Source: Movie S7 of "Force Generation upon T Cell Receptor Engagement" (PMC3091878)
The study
The authors hold a primary human CD4+ T cell in a micropipette and bring it into contact with an antibody-coated bead that acts as a simplified antigen-presenting cell. The bead (2.8 µm) is stuck to a red blood cell held in an opposite pipette. The red blood cell serves as a spring, so its deformation reports force on the bead (biomembrane force probe). They compare beads that engage different T cell surface receptors.

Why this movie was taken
Here the bead carries anti-CD18, an antibody to the β2 chain of the integrin LFA-1, with no anti-CD3. The T cell expresses LifeAct-mCherry, which labels F-actin. Left panel: DIC, with the T cell in the left pipette and the bead and red blood cell on the right pipette. Right panel: mCherry channel of the same field, shown in a colour code for intensity (no colour key is given). Frames are 4 s apart; 80 frames, about 5 min if continuous. No clock is printed. The bead is still apart from the cell in the first frame. Scale bar 5 µm.

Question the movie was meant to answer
How do the T cell's shape, its F-actin and the force probe behave when the cell meets a bead that engages LFA-1 only?

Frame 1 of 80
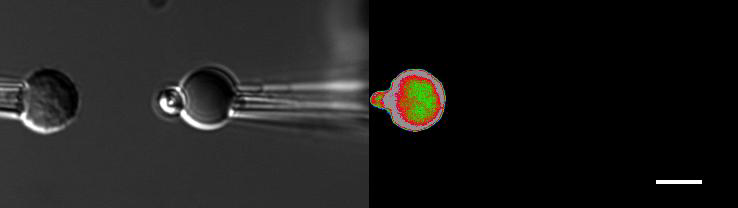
The T cell is at rest, gripped by gentle suction and not yet in contact with the bead. LFA-1 (αLβ2) is the integrin that lets T cells adhere to ICAM-1 on an antigen-presenting cell; its β2 tail couples to actin through adaptors such as talin. In other work, T cell receptor signalling raises LFA-1 affinity and drives actin polymerisation that spreads the cell over its partner. Here the anti-CD18 bead can grip β2 without CD3 engagement, so the experiment asks whether integrin binding alone can make the cell reorganise actin, protrude and exert force. The red blood cell's membrane acts as the spring: a pushing T cell would compress it, a pulling one would stretch it.

For now the bead sits on a nearly round, unloaded red blood cell, separated from the T cell by more than a cell diameter. The T cell body is almost spherical, with a tongue drawn into its pipette and no protrusion toward the bead. LifeAct is arranged in concentric zones. The same colour code in companion recordings nests its levels in an order that makes the broad zone just inside the cell edge the highest, the next zone intermediate and the core lower. So F-actin lies mostly in a cortical shell that runs almost all the way round, including across the neck of the tongue, with no focus on the bead-facing side. This is the baseline.

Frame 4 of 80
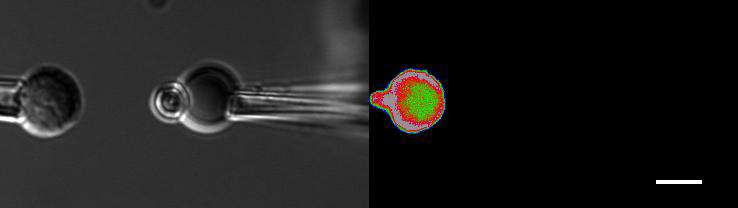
The T cell is still at rest. About 12 s in, the bead remains more than a cell diameter away, so no anti-CD18 can have engaged β2 yet. The cell stays spherical and sends nothing toward the bead, and the red blood cell keeps its rounded, unloaded outline. The altered look of the bead and the slightly larger, softer outlines in the latest frame come from refocusing, not from swelling or force.

The innermost LifeAct zone has become somewhat rounder and more compact, starting before the refocus, and the tongue in the pipette has lost its patch of that same level. Slow cortical turnover, slight cell rotation or mild bleaching could each explain this, and the focus change adds to it in the last frame. Because it precedes contact and favours no bead-facing site, it is background variation, which any integrin-triggered actin response will have to exceed.

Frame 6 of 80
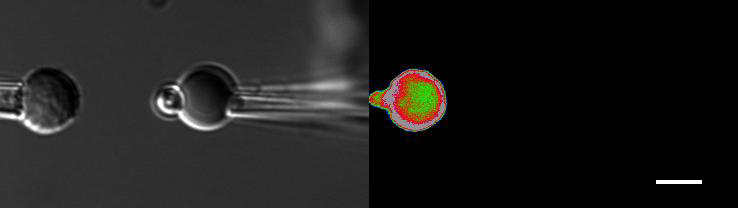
The T cell is still unstimulated at about 20 s. The bead has not closed the gap, so β2 remains unengaged; the cell body stays spherical with no bead-facing protrusion, and the red blood cell keeps its unloaded shape. The bead's sharper appearance is again refocusing, not movement toward the cell.

The LifeAct pattern has partly reversed its earlier drift: the innermost zone is ragged again, and the tongue in the pipette has regained signal at that zone's level, beginning before most of the refocus. This recovery weakens steady bleaching, which I had listed as a possible cause. It fits better with reversible variation, probably from cortical turnover, small movements of the cell or of the tongue under suction, and focus. The resting cell can therefore shift its LifeAct zones within seconds without any bead contact, so only a sustained change localised to the contact would argue for an LFA-1 response.

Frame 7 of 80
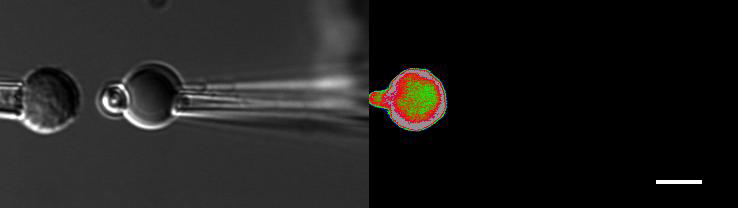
The T cell is still unstimulated, but the experimenter is now bringing it a partner. Between about 20 and 24 s the bead, red blood cell and holding pipette advance together by roughly 6 µm, leaving a gap of about 2 µm, a little less than a bead diameter. The T cell stays in place and extends nothing visible, so it is not reaching for or pulling in the bead. The red blood cell travels without elongating or flattening, as expected of a spring carried through fluid with no load at its tip. The remaining gap is probably too wide for surface microvilli, typically submicron to about a micron long, to let β2 reach the antibody.

LifeAct's innermost, lower zone becomes slightly more ragged and the tongue again loses part of its patch at that level, while the bead-facing cortex gains no focus. This repeats the earlier fluctuation, so I would not read it as sensing of the approaching bead.

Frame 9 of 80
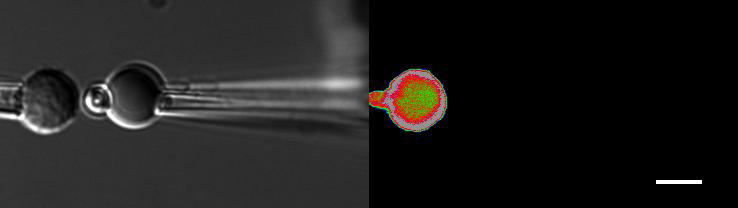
The T cell is at the threshold of contact and still shows no response. The experimenter brings the bead in by roughly 2 µm over 8 s, in a larger step and then a smaller one, so the remaining gap is only a fraction of a micron and the optical fringes of bead and cell nearly merge. At that distance surface microvilli, where they exist, could begin to touch the antibody, so a first few β2 bonds are possible but cannot be seen here.

Nothing yet shows mechanical engagement. The red blood cell keeps its rounded outline and moves in step with its pipette and the bead, so the spring is neither compressed nor stretched beyond what I can resolve. The T cell's near face stays smoothly curved, with no flattening or protrusion.

The actin-rich cortical shell stays continuous around most of the body and forms no focus facing the bead. The lower-level core remains ragged and central, and the tongue loses nearly all of its signal at that level while slipping slightly further into its pipette. These changes continue the drift seen before contact.

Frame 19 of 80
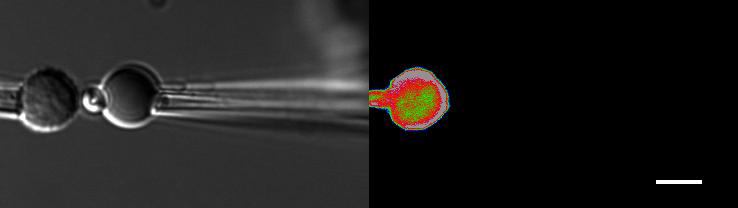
The T cell is now probably in contact with the bead, and about 30 s of possible LFA-1 engagement has produced no protrusion, cup or sizeable force. The experimenter moves bead, red blood cell and pipette in by a final half micron or so by about 40 s. After that the pipette almost holds position. Between 60 and 68 s the bead shifts back about 0.15 µm and the red blood cell shortens by about as much, returning to its unloaded length. Such a small movement could be stage drift or settling at the contact as easily as a push. Bond formation itself remains invisible.

The actin-rich cortical shell redistributes. It disappears from the side near the pipette on the lower flank, while from about 50 s it thickens across the upper flank and the bead-facing side. The bead-facing part is a broad band continuous with the flanks, not a focus confined to the contact, so it is only weak evidence for a local β2 response; cortical flow or slight cell rotation would look the same. Over the same period the tongue slides deeper into the pipette until its tip leaves the field, continuing a drift that began before contact. Suction could therefore contribute to the cortical asymmetry. The upper surface looks faintly bumpier, perhaps small ruffles.

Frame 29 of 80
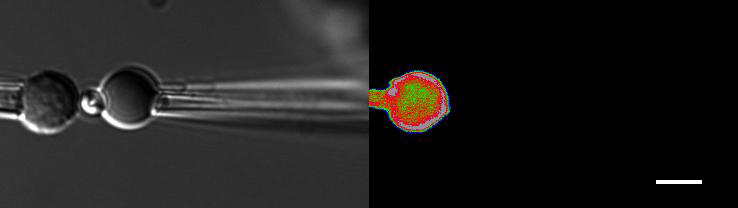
The T cell still mounts no push or wrapping protrusion after roughly 70 s of probable β2 engagement, but the probe begins to lengthen very slightly toward it. From about 88 s the bead and the near side of the red blood cell creep toward the T cell by about 0.15 µm while the holding pipette stays put. This would fit weak tension across an adhesive contact, with slow focus drift as a rival explanation at this size.

F-actin is not gathering at the bead. The broad actin-rich band that faced it at 72 s thins from about 90 s, and the highest LifeAct level shrinks over the whole cortex, leaving arcs on the upper and lower bead-side flanks. The bead-facing enrichment was therefore transient, which weakens it as the start of a cup. A compact actin-rich patch stands out at the pipette-mouth shoulder from about 92 s, probably a local fold or cortical change under suction. The outline becomes slightly angular near the bead, possibly slight adhesion or deformation, but without an actin focus there.

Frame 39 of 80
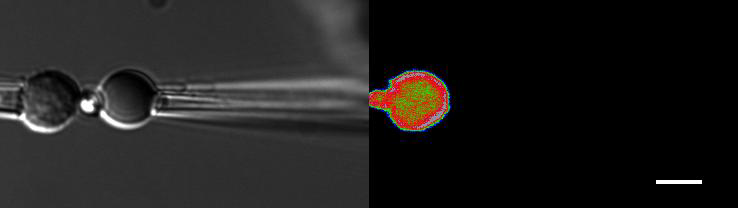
The T cell forms no cup around the bead after roughly 110 s of probable β2 engagement, yet the red blood cell is now slowly losing its round outline. From 112 to 152 s the bead and the near side of the red blood cell move another tenth of a micron or so toward the T cell while the pipette does not follow, and the red blood cell narrows by about a third of a micron. A refocus in this interval changes the bead's appearance and may exaggerate the narrowing. Lengthening along the axis together with narrowing is what a stretched spring would do, so weak tension through an adherent bead is the simplest reading, though a slow change in the red blood cell itself cannot be excluded.

Cortical F-actin becomes patchier without settling at the contact. The actin-rich arcs thin further, least on the lower bead-side flank, while the lower-level core drifts toward the upper bead-facing flank around 124–132 s and then evens out. The shoulder patch breaks up, leaving only traces, which fits a transient cortical fold or local remodelling near the pipette. The slight angularity near the bead has softened. By about 150 s the tongue's rounded tip returns to the edge of the field, so the cell has begun to draw it back.

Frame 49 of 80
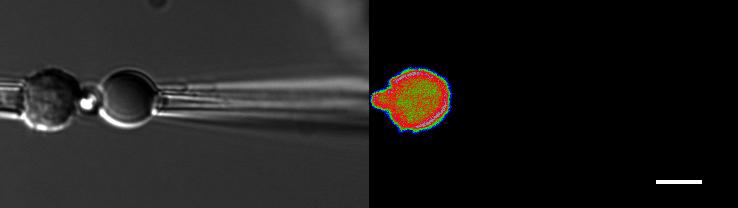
The T cell is withdrawing its tongue from the pipette and roughening its free surface about 150 s into probable β2 engagement. The tongue's tip, which had begun to return before 152 s, is fully in the LifeAct field by about 176 s and retreats slightly further by 192 s. Cortical contraction or a small drop in suction could do this; neither is separable here. From about 180 s a submicron LifeAct-positive bump sits on the lower flank near the pipette, and the upper and lower outlines look bumpier, probably from small ruffles or blebs. These lie away from the bead, so any β2 signalling behind them would be diffuse; ageing or handling could explain them equally.

The red blood cell keeps stretching slowly. It lengthens a little more toward the T cell and narrows by another 0.2 µm, and the bead has now come about 0.35 µm nearer than at 72 s. This continues the weak tension suspected earlier, but no cup forms. The highest LifeAct level persists chiefly as a crescent on the lower bead-side flank, with a fainter arc on the upper flank, and is almost absent where the cortex faces the bead. Any pull is therefore not accompanied by an actin focus at the contact.

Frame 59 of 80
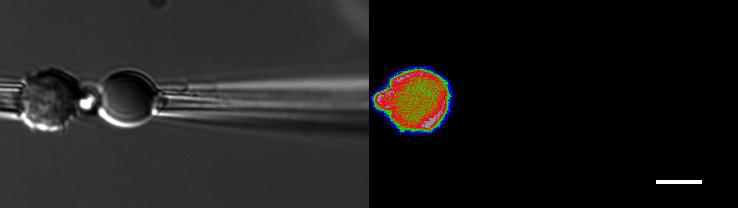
The T cell is concentrating F-actin in its cortex, but not at the bead, about 190 s into probable β2 engagement. From 192 to 232 s the actin-rich crescent on the lower bead-side flank shortens and thickens into a patch lower on the flank, leaving only a thin trace toward the bead axis, and the outline beside it becomes angular. Cortical flow or a small local contraction could do this, though a ruffle or fold seen edge-on would look similar.

The same high level becomes prominent along the tongue's margins by about 212 s and persists, perhaps from cortex rebuilding as the tongue is slackened. The flank bump near the pipette also persists.

The red blood cell narrows until about 210 s and then levels off as a slightly elongated body. Its near side and the bead stay drawn toward the T cell. The weak tension, if that is what this shape records, has therefore stopped growing quickly. No cup forms, and neither actin change is matched by a sudden movement of the bead.

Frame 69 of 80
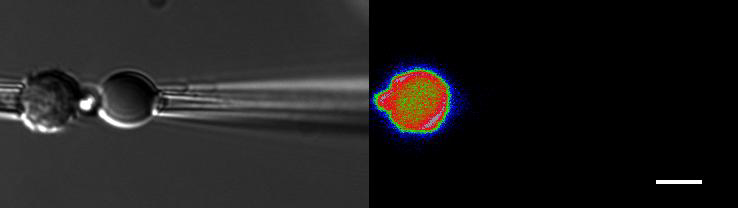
The T cell keeps F-actin enriched on its lower bead-side flank rather than recruiting it to the bead, about 230 s into probable β2 engagement. From 232 to 272 s the actin-rich patch first thickens slightly and then stretches back into a slim crescent, its thin end reaching toward the bead axis. It has now lasted for more than 40 s, so it looks like a stable cortical enrichment or fold. The reshaping is probably slow cortical flow, with slight rotation as an alternative. On the same flank, about a micron from the bead, a tiny spike stands out from about 230–250 s and persists, probably a microvillus-like fold or ruffle; it does not wrap the bead.

The tongue narrows from a rounded bulb to a cone without its tip retreating much, and the high level fades along its lower margin. This suggests that the rebuilt cortex is drawing in the slackened tongue, or that suction changed. The bump near the pipette flattens by about 244 s, as a transient ruffle or bleb would. The widening faint halo is probably stray light or noise lifted by display rescaling as the label dims, not spreading membrane.

The red blood cell stays slightly elongated, and the bead holds its place while the holding pipette drifts back by less than a tenth of a micron. Any tension on the bead is thus small and nearly steady, and no cup forms.

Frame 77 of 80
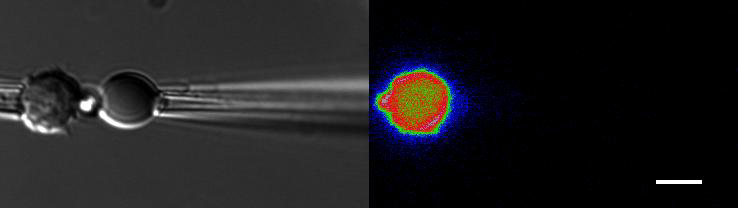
The T cell raises a small pointed protrusion on its lower bead-side flank, beside the actin-rich crescent but clear of the bead, about 260 s into probable β2 engagement. DIC shows the point by about 284 s, and the LifeAct outline gains a matching corner by 292–304 s. Local actin polymerisation probably supports this ruffle or microspike, although a cortical fold turning into profile could look the same. It doesn't reach or wrap the bead, so it is not the start of a cup.

The neighbouring crescent thins but persists, which still fits slow cortical remodelling. The highest LifeAct level shifts from the tongue's upper margin into its tip, which becomes blunter and retreats by only a fraction of a micron at the end, as further cortical rebuilding under weak suction could cause.

Around 276–288 s the holding pipette shifts back about 0.1 µm, yet the bead stays against the T cell and the already elongated red blood cell lengthens slightly instead. A free bead should have followed its pipette, so this small accidental retraction favours real adhesion, presumably through anti-CD18 and β2. The shift is close to the measuring limit, and the surface activity elsewhere is not matched by any movement of the bead.

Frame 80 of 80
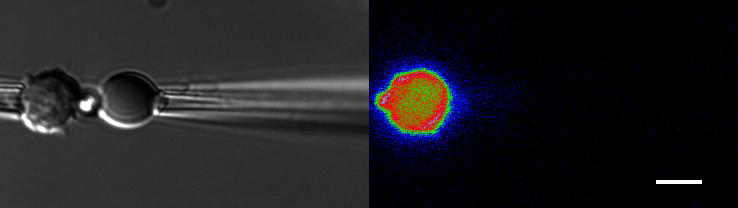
The T cell ends the recording with no push, cup or actin focus at the bead, about 275 s into probable β2 engagement. Between 304 and 316 s the bead holds its place and no protrusion wraps it. The red blood cell keeps the slightly lengthened, narrowed shape it took on after about 90 s, so the contact probably carries a weak, steady pull, though refocusing or a change in the red blood cell could contribute. The pointed protrusion on the lower bead-side flank persists without growing, and its LifeAct corner only sharpens and blunts between frames. The thin neighbouring crescent and the enrichments at the tongue tip and upper pipette-side shoulder also persist, so F-actin stays distributed around the cortex.

This cell therefore remodels its cortex, but antibody contact with β2 alone does not visibly organise that activity into a cup or a directed protrusion. In companion recordings from the same study, beads carrying anti-CD3, with or without anti-CD18, draw a LifeAct focus to the contact within about 20 s and then a protrusion. T cell receptor signalling is thus probably the missing ingredient, although different cells are being compared. In other work, Jurkat T cells likewise do not spread on ICAM-1 alone (PMC6154019), whereas LFA-1 engagement can induce local formin-dependent actin clouds (PMC5778112), so smaller actin responses could escape this view.

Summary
The T cell meets a bead that can grip LFA-1's β2 chain but not CD3, while the red blood cell acts as a spring that would compress under a push and stretch under a pull. Until 20 s the T cell rests as a near-sphere with an actin-rich cortical shell, its LifeAct zones already fluctuating. The experimenter advances the bead from 20–24 s, and contact is probable by about 40 s. For the remaining 275 s no actin cup or bead-directed protrusion forms. From about 90 s, however, the red blood cell slowly lengthens toward the T cell and narrows. The narrowing levels off near 210 s, while slight lengthening continues.

The cortex remodels throughout. A broad actin-rich band faces the bead and upper flank at about 50–90 s, then fades. The tongue slides deeper into the pipette early and withdraws from about 150 s, and the surface roughens. The highest LifeAct level shrinks to a crescent on the lower bead-side flank, condensed at 192–232 s and thin but present at the end. A small pointed protrusion appears beside it by about 284 s, clear of the bead. The late halo also appears in companion recordings and suggests display rescaling as the label dims, so signal levels are not comparable over time.

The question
With a bead engaging LFA-1 only, the T cell keeps a nearly round body, remodels its cortex without a lasting F-actin focus at the contact, and never visibly pushes the bead away. Frames 19–80 show this, against the pre-contact baseline in frames 1–7. In companion recordings, beads with anti-CD3 draw an actin focus to the contact within about 20 s and then a protrusion, so CD3 engagement probably makes the difference, though different cells are compared. The probe is not quite silent: between frames 23 and 80 the red blood cell lengthens by roughly 0.3–0.7 µm, depending on the edge used, and narrows, while the bead moves about 0.4 µm toward the cell. This fits weak tension through an adherent bead, but refocusing or a red blood cell change could contribute, and no stiffness is given to convert it to force.

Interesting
The red blood cell stretches without an actin focus at the bead, and the bead stays put when its pipette drifts back about 0.1 µm near 280 s. β2 bonds may hold the bead and transmit weak cortical tension. I am confident of the shape change, less so of its cause. A deliberate retraction, an isotype-coated bead and a red blood cell left untouched for five minutes would test it.

The actin-rich cortex goes from a nearly continuous shell to scattered patches. Cortical F-actin could be breaking up or redistributing. Confidence is low, because thinning begins near contact and bleaching or rescaling could contribute. Raw-intensity confocal imaging with a membrane marker and a no-bead control would test it.

The surface roughens late, and the tongue withdraws and narrows to a cone. Diffuse β2 signalling, ageing, pipette stress or falling suction could cause this. The changes are clear, the mechanism uncertain. Record and hold the pressure constant, compare isotype-coated beads, and add Arp2/3 or myosin inhibitors: ruffles should depend on Arp2/3, blebs on myosin.

